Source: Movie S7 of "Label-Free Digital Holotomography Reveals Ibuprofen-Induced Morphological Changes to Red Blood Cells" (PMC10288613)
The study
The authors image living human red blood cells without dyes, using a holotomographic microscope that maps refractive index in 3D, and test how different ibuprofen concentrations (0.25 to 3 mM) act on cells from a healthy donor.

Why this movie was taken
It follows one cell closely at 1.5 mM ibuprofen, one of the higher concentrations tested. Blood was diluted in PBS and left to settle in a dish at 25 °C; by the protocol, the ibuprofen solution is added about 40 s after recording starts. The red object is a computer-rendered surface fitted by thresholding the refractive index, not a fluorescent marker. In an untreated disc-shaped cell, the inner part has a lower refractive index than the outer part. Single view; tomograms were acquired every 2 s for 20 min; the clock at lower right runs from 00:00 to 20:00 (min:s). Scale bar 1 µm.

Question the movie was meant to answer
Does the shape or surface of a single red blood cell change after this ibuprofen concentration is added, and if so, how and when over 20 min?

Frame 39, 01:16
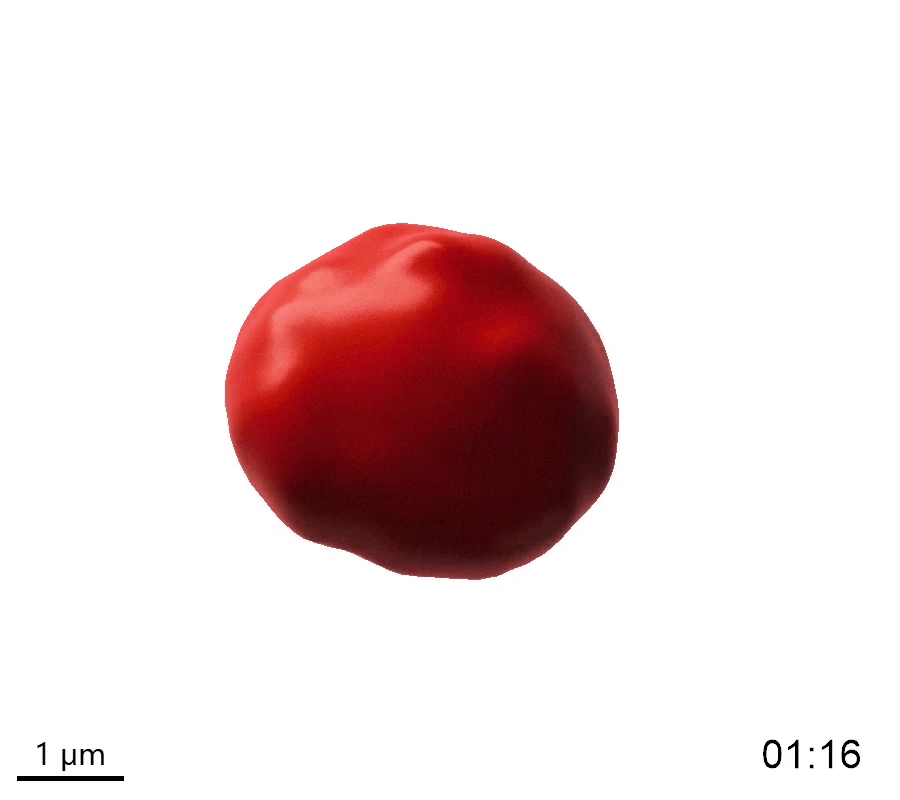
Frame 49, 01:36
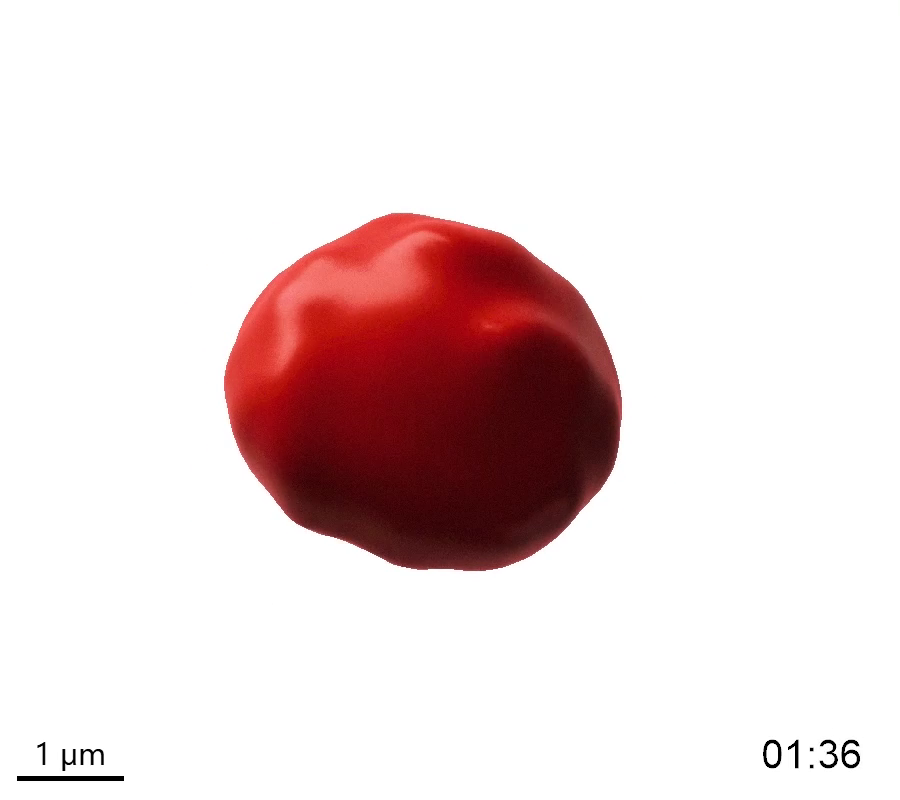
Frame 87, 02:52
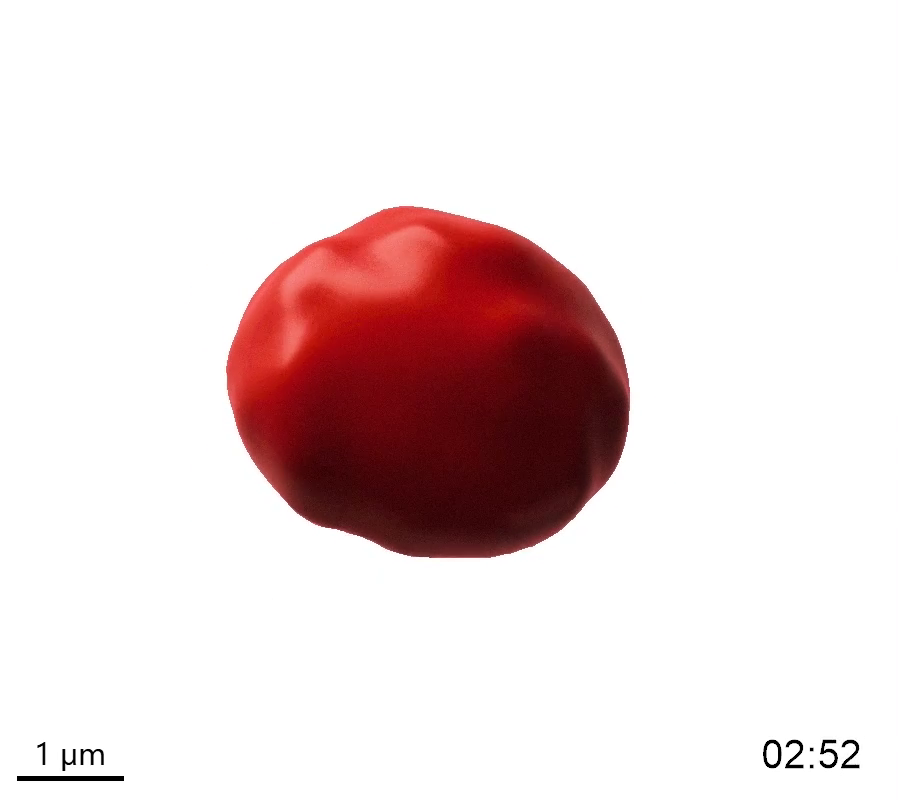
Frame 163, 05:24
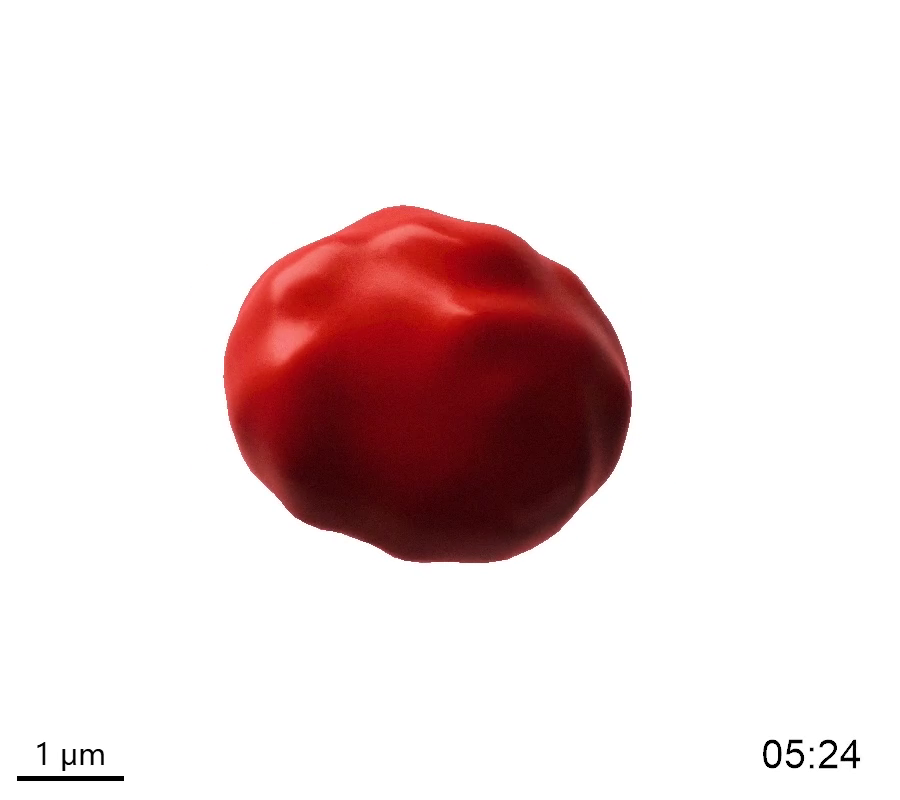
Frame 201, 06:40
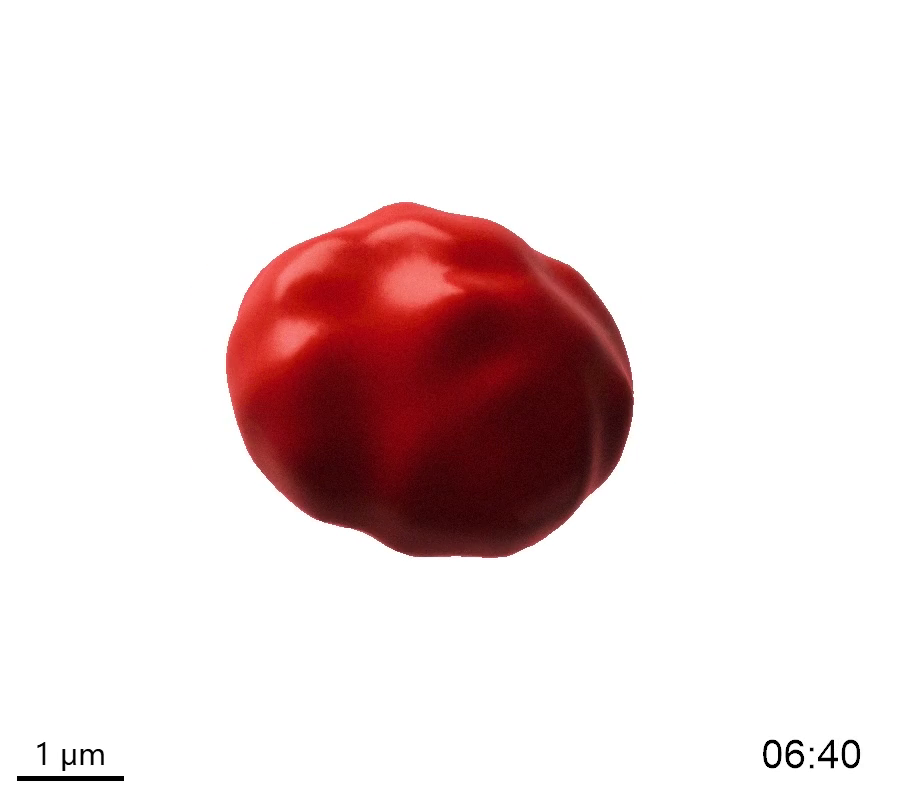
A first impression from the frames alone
Body becomes less round while bumps become finer: two echinocyte indices move in opposite directions. Frames: after the fast response the body is nearly round (about 3.7 by 3.3 µm at 01:16). By about 10:00 it has re-elongated to about 4.1 by 3.3 µm, roughly along the direction of the original long axis, while bumps become smaller and more separate. Established: along the usual echinocyte sequence, a bumpy ellipsoid precedes a bumpy sphere, and stronger outer-leaflet excess gives both rounder bodies and smaller, more numerous bumps. Inference: simple further progression does not predict the loss of roundness, and simple recovery does not predict the finer bumps. The slow phase, which the notes read as continuing crenation, may partly be a stalled retreat from a near-spherical overshoot. Drug crossing to the inner leaflet, dilution of a local bolus or skeletal relaxation could cause it. It ends near 10 min, similar to the 5–10 min recovery the summary reports for cells at probably lower doses.

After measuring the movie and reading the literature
Drugged red cell loses roundness as bumps rise
After a high ibuprofen dose turns a red blood cell into a nearly smooth ball within half a minute, the cell spends about ten minutes becoming slightly less round while bumps rise on its surface; this may be a partial recovery that stops short, but the movies do not prove it.

A red blood cell given 1.5 mM ibuprofen collapses from a disc to an almost smooth ball in under half a minute. The first reader saw it then lose roundness while its bumps became finer, two trends that should not go together if the cell simply moved along the usual sequence of crenated forms.

The loss of roundness is real in this cell. The outline ratio climbs from 1.14 to 1.29 between about 1.3 and 11 min and then stays flat. The best match in the whole-field movie elongates from 1.10 to 1.19 seen from above at three index thresholds, so it is not tilt. As a group effect it is weaker: 18 of 23 higher-dose cells move that way, mostly by little, and at 1.5 mM the trend is not significant.

The robust change is in bump height. Relief roughly doubles in the main cell at all scales and rises in 22 of 23 higher-dose cells. Finer spacing is weak: bump size shrinks only from about 27 to 24 pixels. The main cell's outline does become finer, but across cells that shift is not significant.

Roundness is greatest at the last stage of the standard order, a sphere with small projections. Stepping back from that end should give less roundness and more visible bumps together. So a stalled partial retreat is the likeliest single reading, at about one in two, and no conflict between two indices is needed. Constant volume near 80 fL argues against swelling. The paper's count after 1.5 h, where most 1.5 mM cells are normal again, also fits a dose near the edge of recovery.

The main evidence against comes from a positive control. Cells that visibly recover at 0.5 mM lose relief in 9 of 10, coarsen in 10 of 10 and do not elongate. They start from large spikes rather than a smooth ball, which may explain the contrast, but that is inference. Continued sharpening of the bumps, which alone would lower sphericity, stays open at about three in ten. Nothing here tests cause: drug redistribution, dilution, lost membrane and skeletal change are all untested.

The paper already plots sphericity peaking at 0.95 and falling to 0.91 and pictures the bumps emerging. It does not measure the bumps or discuss a partial return at high dose. Two cautions for data users: si_007 duplicates this movie in all nine frames compared, and the scale bar makes a 7.74 micron cell look 4.8 microns wide.

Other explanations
1. Continued or sharpening crenation, no retreat (about 30%). For: relief rises in 22/23 cells, the opposite of the 0.5 mM recoverers; bumps add surface area at constant volume, which alone lowers sphericity; many cells barely elongate. Against: the sphero-echinocyte end should be roundest with the smallest projections, and the main cell's plan outline truly elongates.
2. Opposed indices, the reader's framing (about 10%). For: main-cell outline becomes finer (+1.99 modes) while it elongates; 15 of 23 cells show both signs. Against: the finer shift is not significant at either dose (p 0.27, 0.21), and shading scale barely changes.
3. Surface or index artefact (about 5%). Index falls about 10%; but elongation holds at three thresholds. It may exaggerate relief.
4. Swelling (about 3%). Area from above +5% and apparent Hb concentration falls, but volume is flat near 80 fL.
5. Tilt (about 2%). Steady orientation, change seen from above, 3D sphericity falls.
6. Vesicle loss fixing the stall: a cause for the halt, not excluded. Apparent area never returns and Hb content falls about 33>30 pg; no vesicles were tracked.

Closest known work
PMC10288613 (opened; source): same cell, plots the sphericity fall and pictures the bumps emerging. Left as new: relief rises in 22/23 higher-dose cells after the fast response, opposite to 0.5 mM recoverers, and the partial-retreat reading.
PMC6474605 (opened, passages; nearest independent paper): model and review of stage order; shape factor highest at the sphero-echinocyte with small projections; transformations reversible at constant area and volume. Same ordering logic; differs in being equilibrium modelling, without drug or minute-scale kinetics.
PMC12651043 (listing only): minocycline echinocytes largely reversible with albumin; fixed times, other drug.
PMC11854928, PMC10813235, PMC8906515 (listings only): stage progression or storage forms, no minute-scale partial return.
Six searches, open-access titles and abstracts only.

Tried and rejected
Plan-view aspect ratio as a marker of recovery: rejected, rises in only 3 of 10 recovering 0.5 mM cells. An earlier window and test gave aspect ratio p=0.042 at 1.5 mM; with resampled frames it is 0.064, and 0.12 without the main cell, so I do not claim it for 1.5 mM cells generally. Fixed-threshold bump count as evidence for finer bumps. Nearest-neighbour spacing: too noisy, 38-84 px. Texture in field projections: confounded by the central dimple. Across-cell link of roundness loss and relief gain: rho 0.41, p=0.18 at 1.5 mM; rho 0.65, p=0.03 at 3 mM. Low-dose single cell: bump size grows 29.5 to 34.5 px before smoothing, opposite to the main cell. si_007 as replicate: identical file content. A check returned no output and was rerun on a subset. No sham-addition movie was opened.

